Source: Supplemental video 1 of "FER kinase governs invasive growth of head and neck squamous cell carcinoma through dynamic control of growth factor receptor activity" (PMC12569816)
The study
The authors use patient-derived tumour organoid models to ask what FER, a non-receptor tyrosine kinase, does in growth factor receptor signalling and invasion. FER-iKD cells carry a doxycycline (DOX)-inducible shRNA against FER.

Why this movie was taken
It follows uptake of EGF, the ligand of EGFR, as a proxy for receptor trafficking inside cells. T4 FER-iKD cells on collagen-coated slides were given Alexa-555-conjugated EGF and imaged live for 10 minutes; signals were quantified in IMARIS. Video 1 is listed as with DOX (FER knockdown) and video 2 as without (control). File order points to video 1, but no condition is printed in the frames, so this is not certain. Single panel: coloured spots and track lines on black, with dashed outlines that the text does not explain. The colour bar is labelled Time; the meaning of the spot colours is not stated. The printed clock runs from 0:00 to 10:00. Scale bar 10 µm.

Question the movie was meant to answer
Where are the EGF signals in these cells, and how do they move over ten minutes?

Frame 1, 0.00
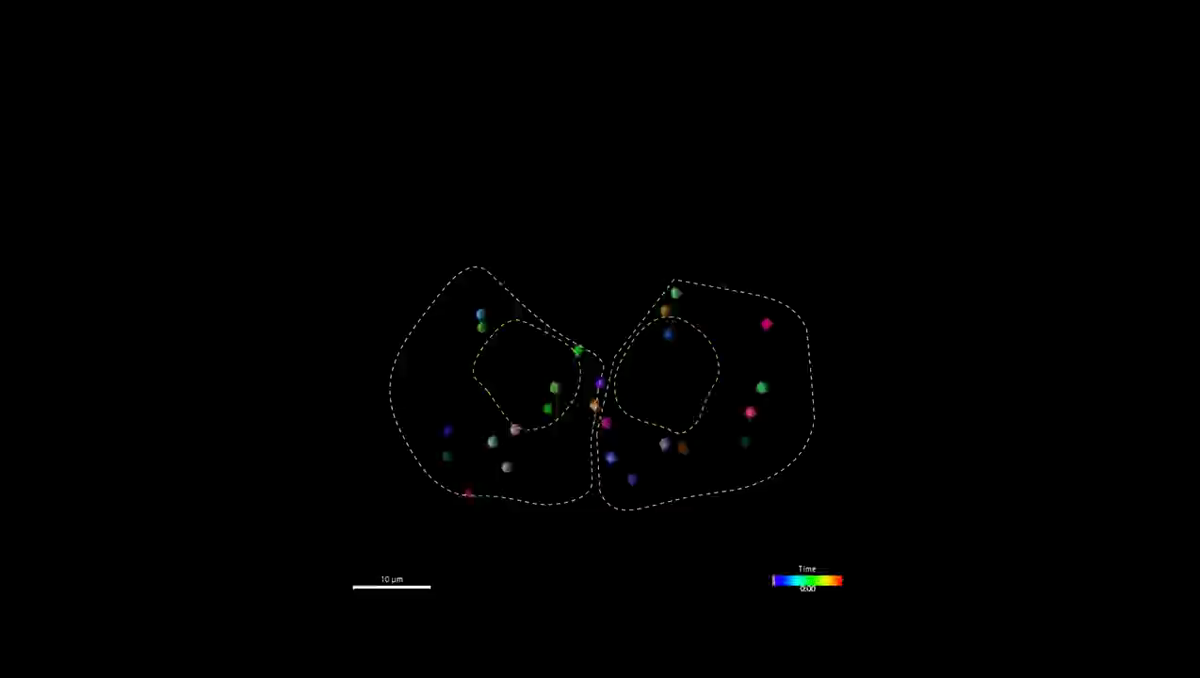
Two neighbouring head and neck carcinoma cells are handling EGF, whose Alexa-555 label reports the ligand rather than EGFR itself. The outer dashed outlines probably mark the cell borders, closely apposed between the pair, and the inner ones the nuclei, about 14 µm across. In epithelial cells generally, EGF binding activates EGFR, and the complexes enter by clathrin-dependent and other routes within minutes. They reach early endosomes, from which they recycle to the surface or travel along microtubules by dynein toward perinuclear late endosomes and lysosomes. That choice helps set how long the receptor signals; in breast cancer cells FER tips it toward recycling (PMC7797899). The experiment asks what FER does to this traffic here; this is probably the knockdown condition, though the frame cannot confirm it.

At the clock's start, EGF already occupies roughly two dozen discrete sites shared between the cells. Some lie at the borders, including the contact between the cells, and others are scattered through the cytoplasm, with no perinuclear cluster. These could be surface receptor clusters or early endosomes; without a membrane or endosome marker, the two cannot be separated. The few sites within the nuclear outlines probably lie above or below the nucleus in projection. The spots are software-rendered detections, so their size does not measure vesicles, and no movement can be judged yet.

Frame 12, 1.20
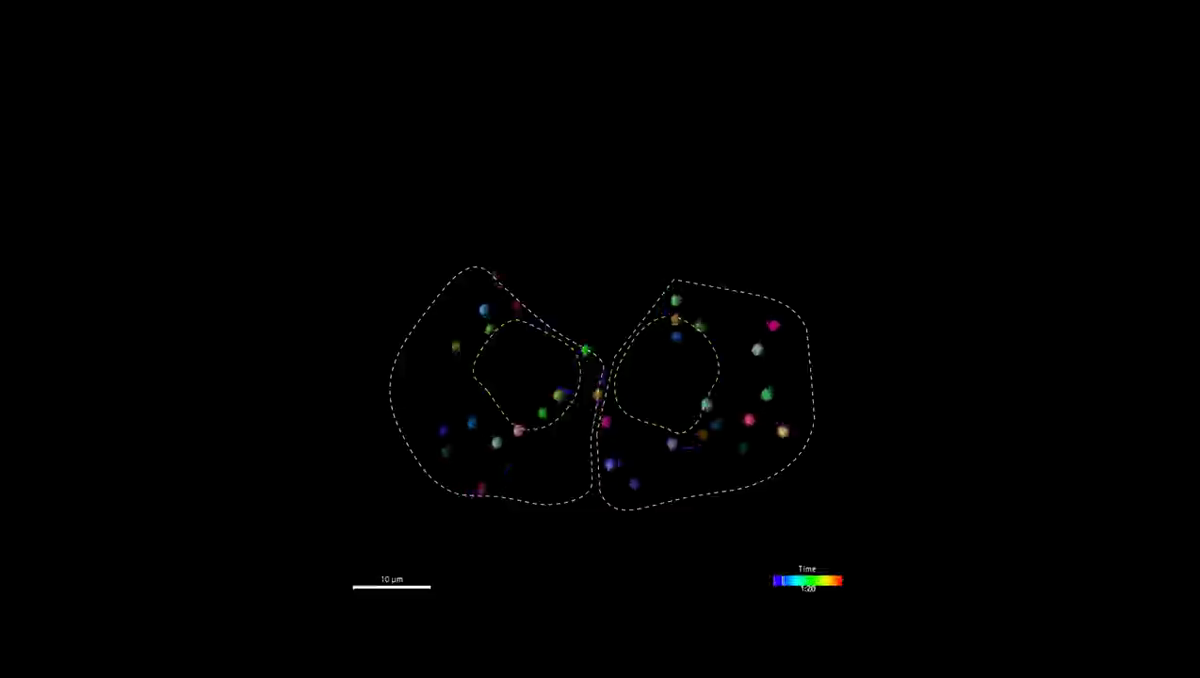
Over these 80 seconds the cells hold most of their EGF in place: the majority of sites shift by only about 1 µm, as expected for receptor clusters still at the surface or endosomes that are tethered or paused. One carrier differs. Beneath the nucleus of the right-hand cell, an EGF site moves roughly 2 µm within about 20 seconds, then creeps another micrometre or so, leaving a short track. That run and slowdown suggest intermittent motor-driven transport, although microtubules are not labelled; it travels mostly alongside the nucleus rather than straight towards it.

Several EGF sites also appear in both cells, at the periphery and near the nuclei, while a few, including one at the cell contact, fade. EGF may be concentrating in newly formed endosomes, but vesicles could also be crossing the detection threshold or focal plane, since some sites vanish briefly and return. The cells show no general inward convergence of EGF yet.

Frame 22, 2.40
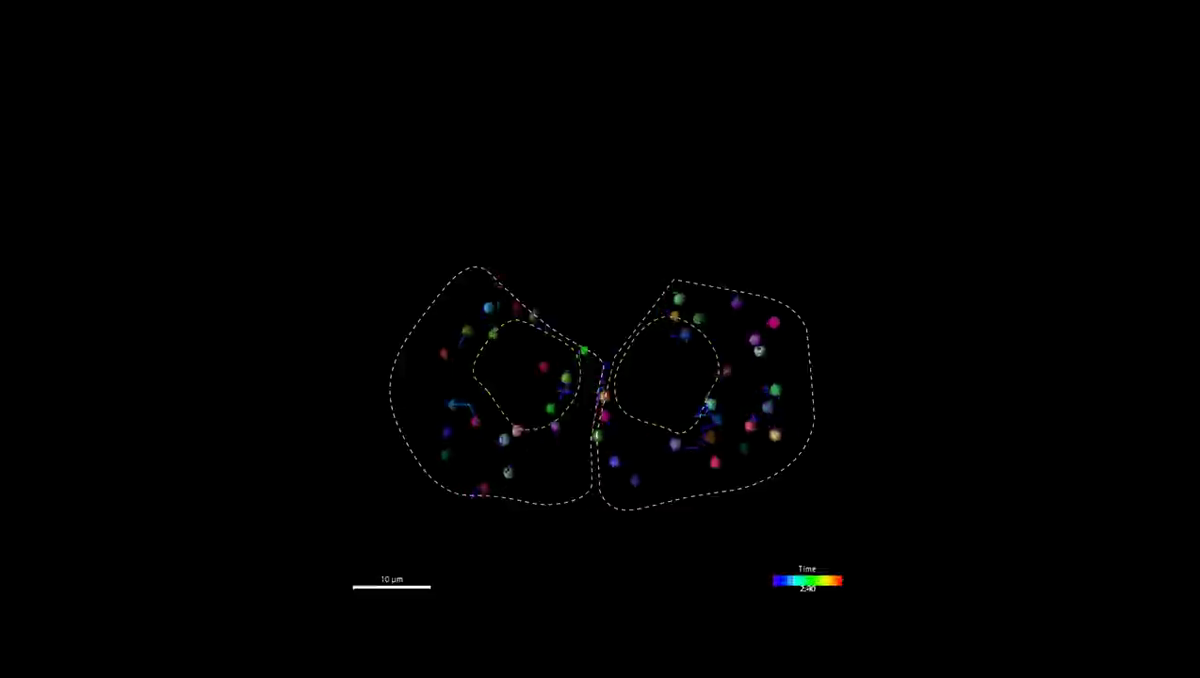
The cells move EGF in short, intermittent steps with no shared direction. In the left cell, a site a few micrometres from the nucleus drops out, reappears almost 3 µm further along the nuclear edge, then turns sharply and covers another 2 µm or so outward in the last 20 seconds. That outward leg could be kinesin-driven, as on the way to recycling, but nothing here shows it reaching the surface. A separate site is also detected where the carrier began, so a stationary endosome may have been linked to a different, moving one. At the lower edge of the right-hand nucleus, another site shifts about 2 µm, comes back just over 1 µm in the next 20 seconds, pauses, then moves back the rest of the way. Such reversals suit endosomes carrying opposing motors, although a neighbour is detected in its former place at the moment it leaves, so swapped identities could mimic them.

Most other sites still shift only about 1 µm, probably confined or paused. Detected sites rise from roughly 30 to 40 across both cells, consistent with continuing uptake or concentration of EGF in endosomes, though some detections still flicker. No perinuclear cluster has formed.

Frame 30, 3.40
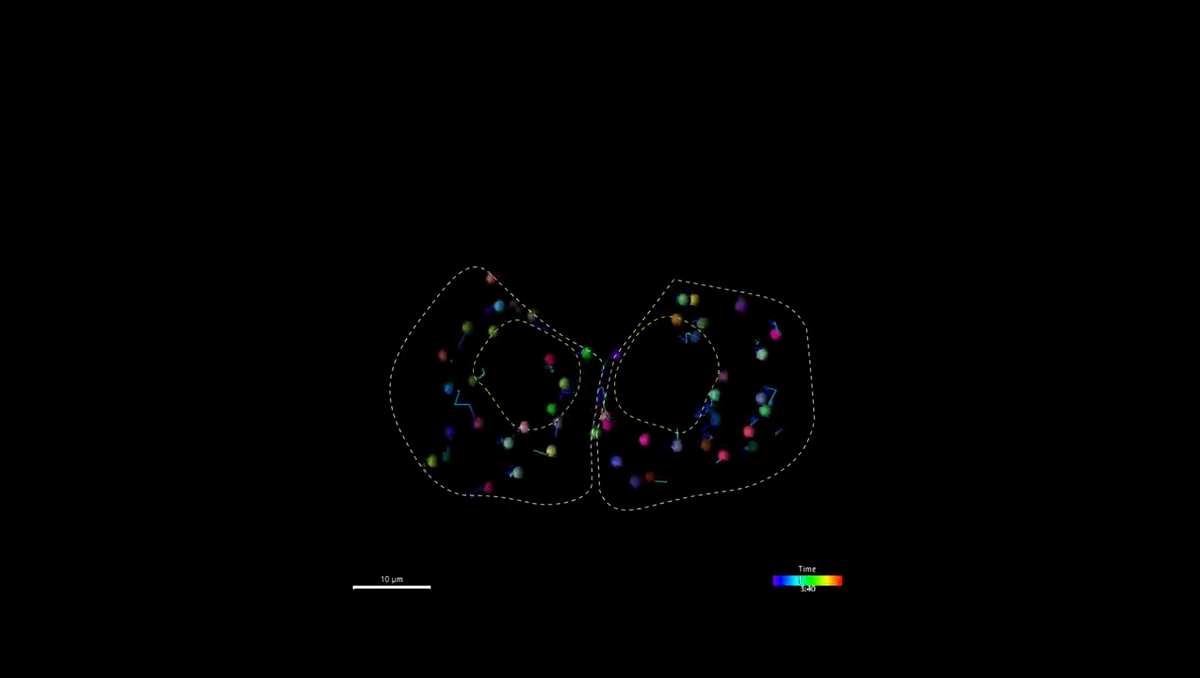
The cells are now moving more of their EGF, but the moves stay short, mostly 1–3 µm, with no common route inward. In the right-hand cell, a site between nucleus and outer border jumps just over 2 µm within 20 seconds and then nearly stops, while one below the nucleus steps about 2 µm to the nuclear edge and is back by the end. Such run–pause–reversal behaviour suits endosomes switching between opposing motors. Linking errors remain possible: the jumping site lands exactly where a neighbour had been as that neighbour itself shifts away, and the returning site briefly went undetected.

The left cell's outward-moving carrier turned again and is still several micrometres from the outer border, which weakens the recycling reading. In the same cell, a newly detected site glides just over 2 µm toward the neighbour over 40 seconds. At the cell contact, EGF shifts about 2.5 µm along the border, possibly in or just beneath the membrane. Detections rise from about 40 to nearly 50, with some still flickering, so uptake or concentration in endosomes may be continuing. No perinuclear cluster has formed.

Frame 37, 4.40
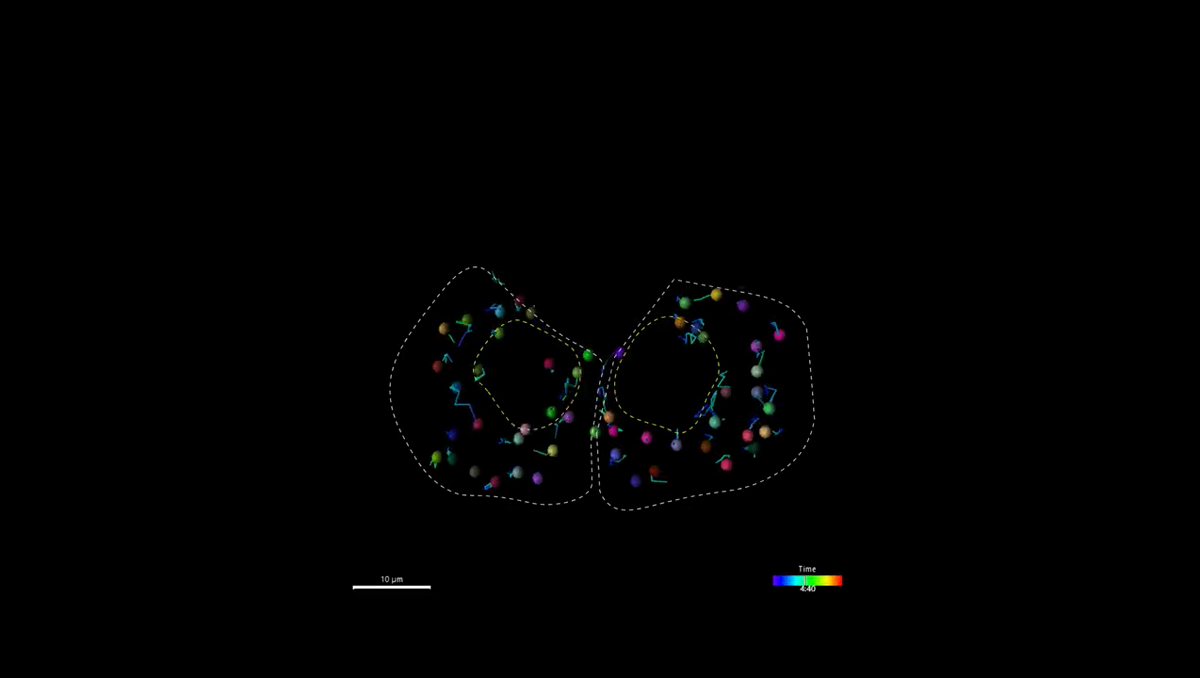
The cells still redistribute EGF locally rather than gathering it around the nuclei. The clearest carrier is in the right-hand cell, where a site above the nucleus travels nearly 3 µm over the minute in steps of about 1 µm, sideways and slightly toward the outer border. Its average of about 0.05 µm/s is well below typical motor speeds, so it probably makes brief runs between pauses. Beside the same nucleus, a site drifts down the nuclear edge, then shifts about 2 µm in the last 20 seconds to where a neighbour has just vanished. This could be transport, endosome fusion or a track switched between close vesicles.

In the left cell, the carrier that ran outward earlier now stays within about 1 µm, so it still gives no sign of reaching the surface. Detections hold at about 50 as new sites offset losses, with no clear sign of net EGF accumulation.

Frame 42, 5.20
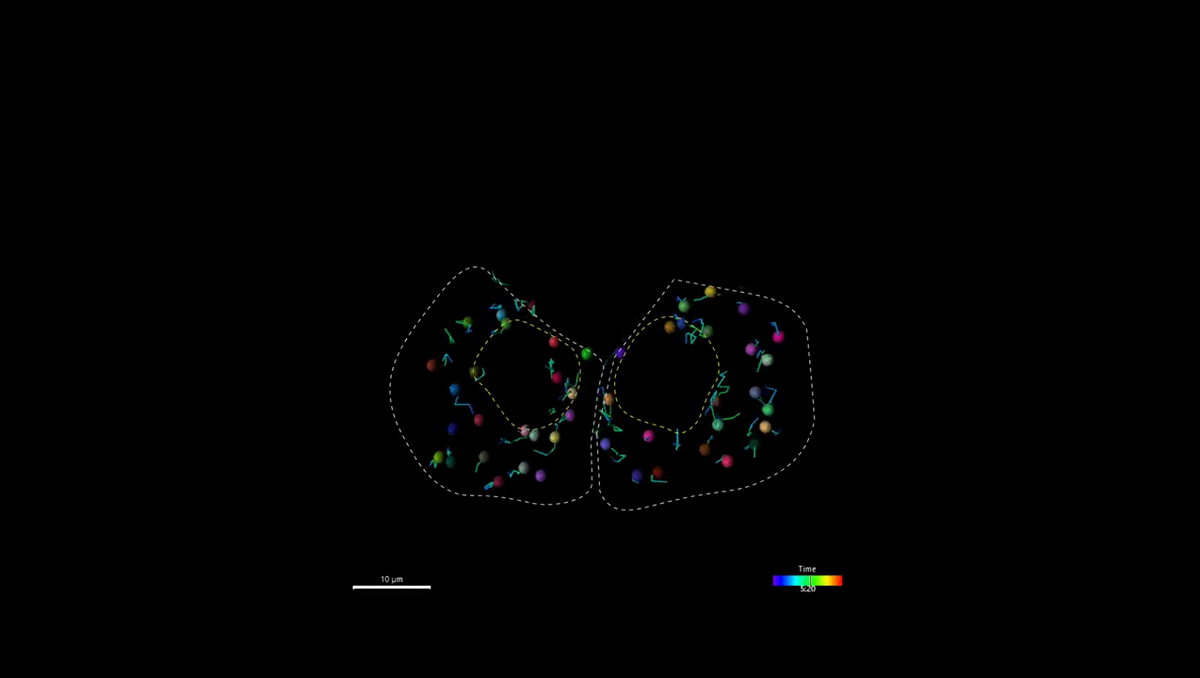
The cells keep moving EGF in brief, poorly coordinated steps. In the left cell, one carrier shifts about 2 µm along the lower nuclear edge within 20 seconds and then stops, while a site below it turns and moves about 1.5 µm toward the nucleus in the last 20 seconds. Both suit endosomes alternating between motor-driven runs and pauses, but one inward step does not establish delivery to late endosomes.

In the right-hand cell, the EGF site that had vanished beside the nucleus is redetected 20 seconds later about 2 µm further out, then drops out again, while its track continues outward. This may be an endosome leaving the nuclear edge, though the gap makes its identity uncertain. Beside the cell contact, another site moves steadily, just over 2 µm in 40 seconds, parallel to the border, which could be transport just beneath the membrane or a moving surface cluster. The carrier that had travelled above the right nucleus stalls and backs up about 1 µm, so its run was not sustained.

Detections fall from about 50 to the mid-40s, with losses in both cells; vesicles leaving focus, dimming or fusing could explain this, so it does not show EGF degradation. There is still no perinuclear cluster.

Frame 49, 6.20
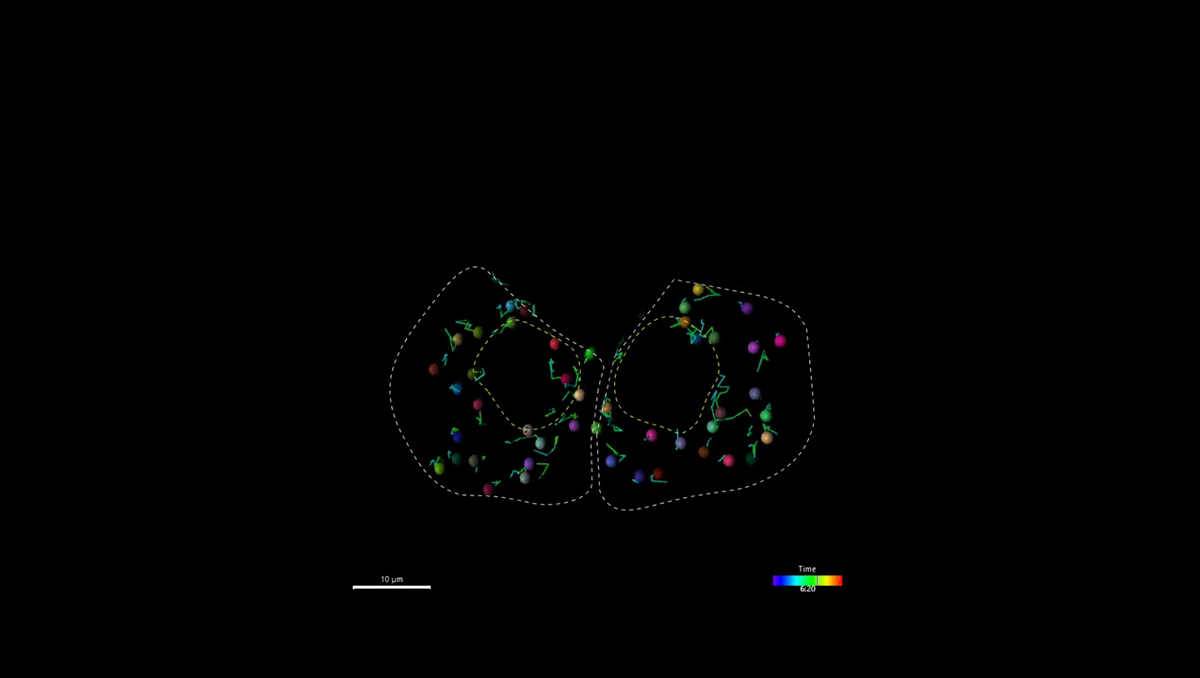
The cells keep relaying EGF in brief runs that tend to turn or reverse, with no net movement toward the nuclei. In the left cell, an EGF site below the nucleus moves about 1.5 µm upward, then turns sharply and runs nearly 2.5 µm sideways in the last 20 seconds, stopping beside another site. That could set up endosome contact or fusion, but they remain separate detections. Another site moves nearly 2 µm toward the lower outer border in 40 seconds and stops about 1 µm inside it. This would fit recycling, though no return to the surface is visible.

In the right cell, the site that had been leaving the nuclear edge is redetected within 20 seconds another 2 µm or so outward, about 4 µm from where it was last seen at the nucleus, and then pauses. It is among the longest outward moves here and would suit kinesin, if the track is right. A site near the upper border retraces about 2 µm of its earlier path. Two neighbours at the nuclear edge both shift about 2–2.5 µm in the first 20 seconds, undoing the opposite shift they made a minute before, and one takes the other's former place; swapped track identities are likely.

Detections recover to about 50, then end in the high 40s as several sites that had dropped out return, including one at the cell contact. The earlier dip was therefore largely flicker rather than lasting loss of EGF.

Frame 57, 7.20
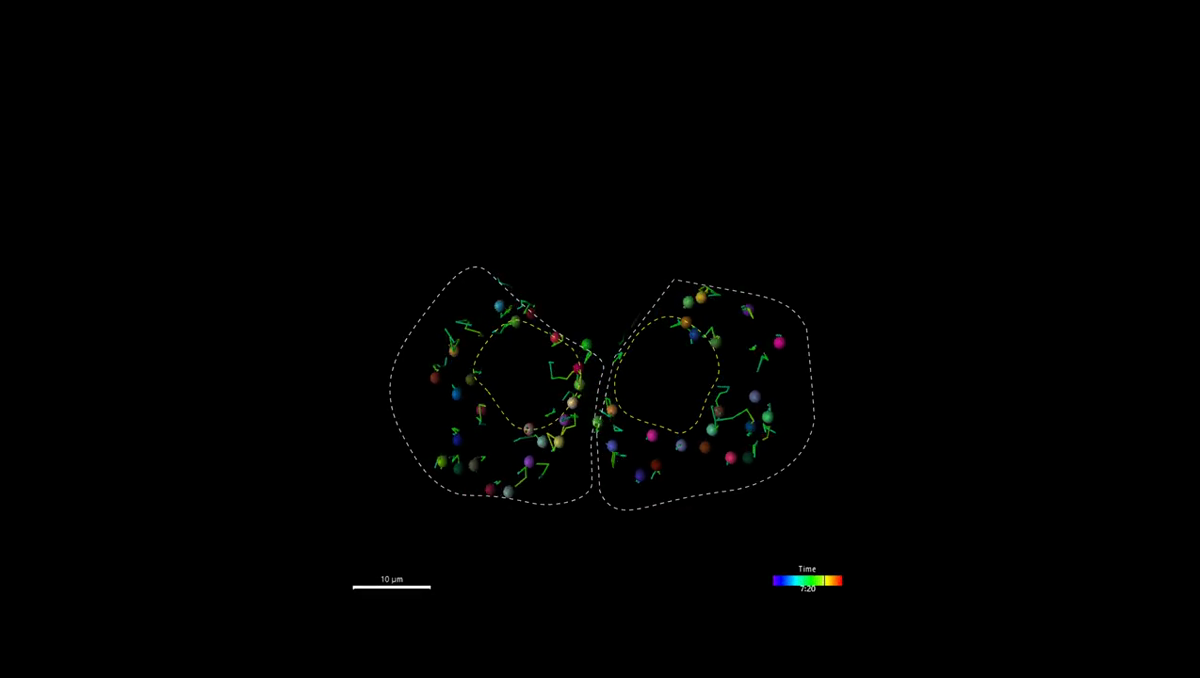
The cells are still moving EGF both towards and away from the nuclei. In the left cell, the site beside which the sideways-running carrier had stopped travels nearly 3 µm outward, more than half of it in the first 20 seconds, ending less than 1 µm inside the lower border; the carrier itself stays put. This is among the better candidates for recycling, but the ligand is not seen returning to the surface, and the site briefly goes undetected on the way.

Below the same nucleus, a newly redetected site runs about 2.5 µm up to the nuclear edge in 20 seconds, then back out about 2 µm in the next 20. Opposing motors could produce this, but it ends almost where a neighbour had just left, so swapped track identities are possible.

Four sites now line the contact-facing edge of the left nucleus, having arrived from different directions or newly appeared, so this is weak evidence of perinuclear gathering. The right cell mostly shows confined shifts of about 1 µm, and total detections settle in the mid-40s.

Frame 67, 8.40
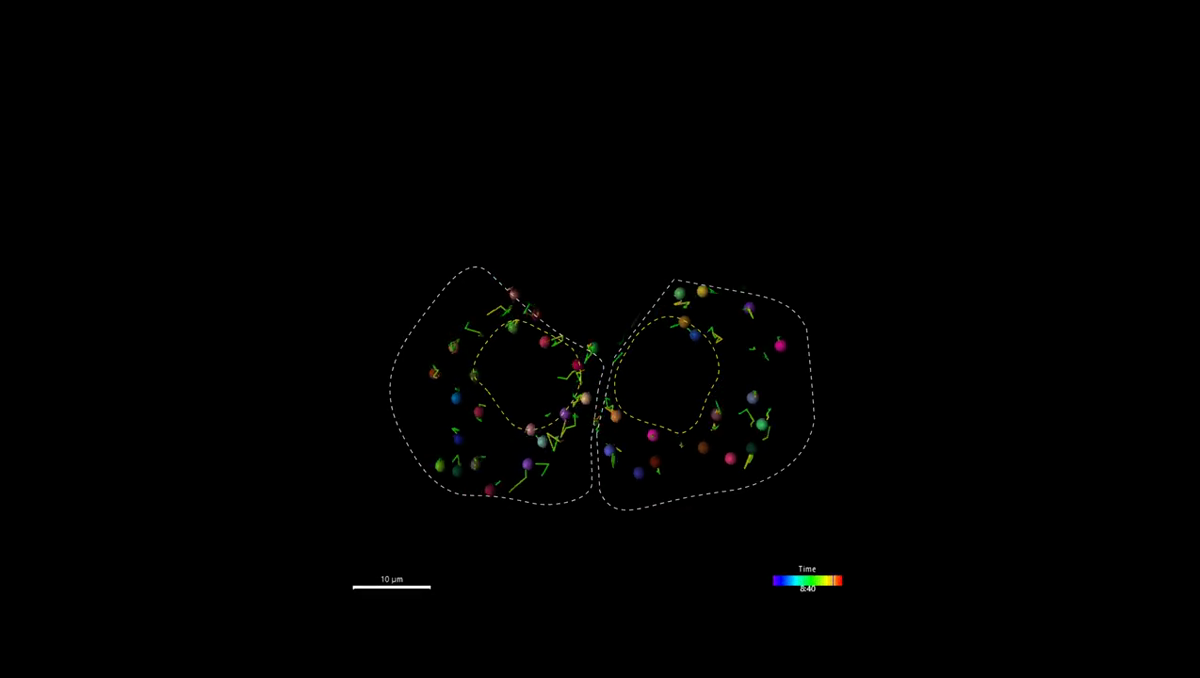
The cells continue moving EGF in short reversible steps, but fewer sites remain detectable. In the left cell, the recycling candidate that stopped just inside the lower border vanishes within 20 seconds and is not seen again. Fusion with the surface and release of EGF could do this, but so could dimming or leaving focus, with no surface signal to decide.

At the contact-facing edge of the left nucleus, one of the four gathered sites vanishes and another moves nearly 2 µm outward, so the hint of perinuclear gathering has weakened. In the right cell, a site near the contact reaches the border, then moves about 1.7 µm back inside. Another, below and beyond the nucleus, shifts outward, then returns just over 2 µm inward in 20 seconds, consistent with opposing motors.

Detections fall from the mid-40s to just under 40, with losses in both cells. The long-lived site at the cell contact now flickers on and off, so falling signal or focus may contribute; degradation is not shown.

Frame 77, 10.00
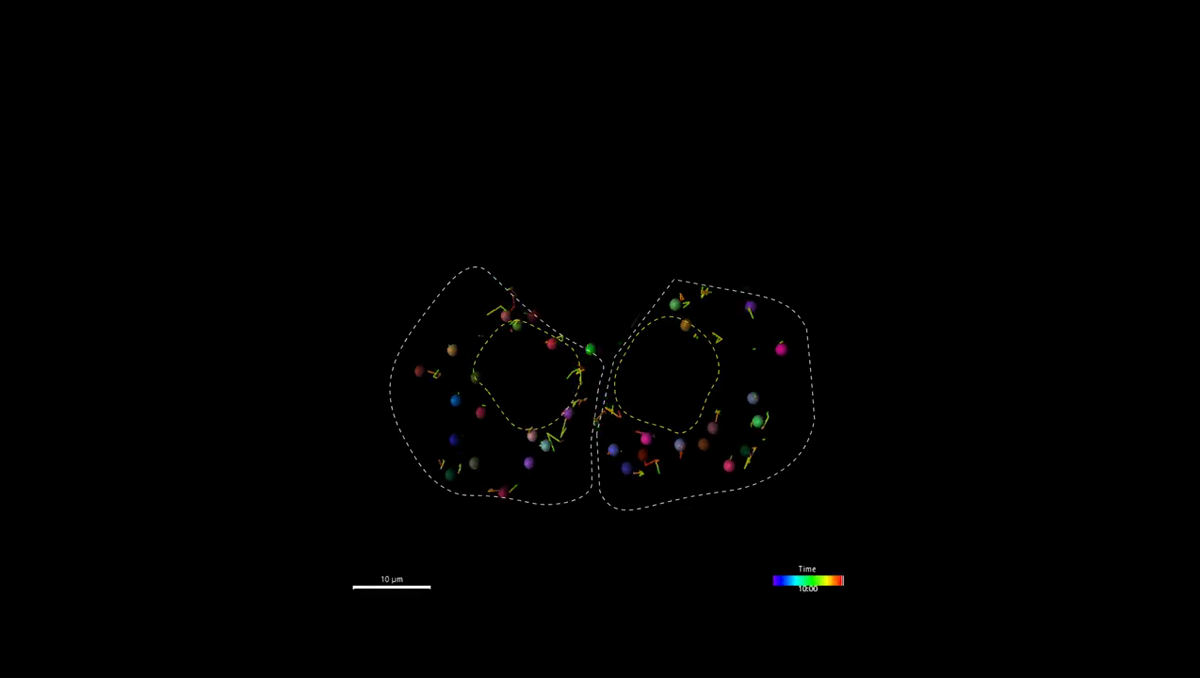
The cells end the ten minutes with EGF still dispersed and still moving in brief runs. In the left cell, a site on the upper border moves about 3 µm inward over roughly the last 40–60 seconds, stopping near the nucleus. This is among the clearer inward moves and fits EGF entering in an endosome, although it goes undetected once as it leaves the border. Another site in that cell shifts nearly 2 µm outward in 20 seconds, then almost stops.

In the right cell, a site below the nucleus runs 2 µm toward the contact, then most of the way back, again suggesting opposing motors. The left nucleus's contact-facing edge loses two more sites, so the earlier gathering did not last.

Detections fall from just under 40 to the low 30s. Fading dye, focus or fusion could explain this as well as ligand loss. No perinuclear cluster formed: the median distance of EGF sites from the nuclear centre is about 10 µm, as at the start. In the companion movie, probably the control, it falls from about 13 to 8 µm over the same ten minutes. Weak inward transport after FER knockdown would fit that contrast, but with one pair of cells in each movie and no printed condition, it stays a guess.

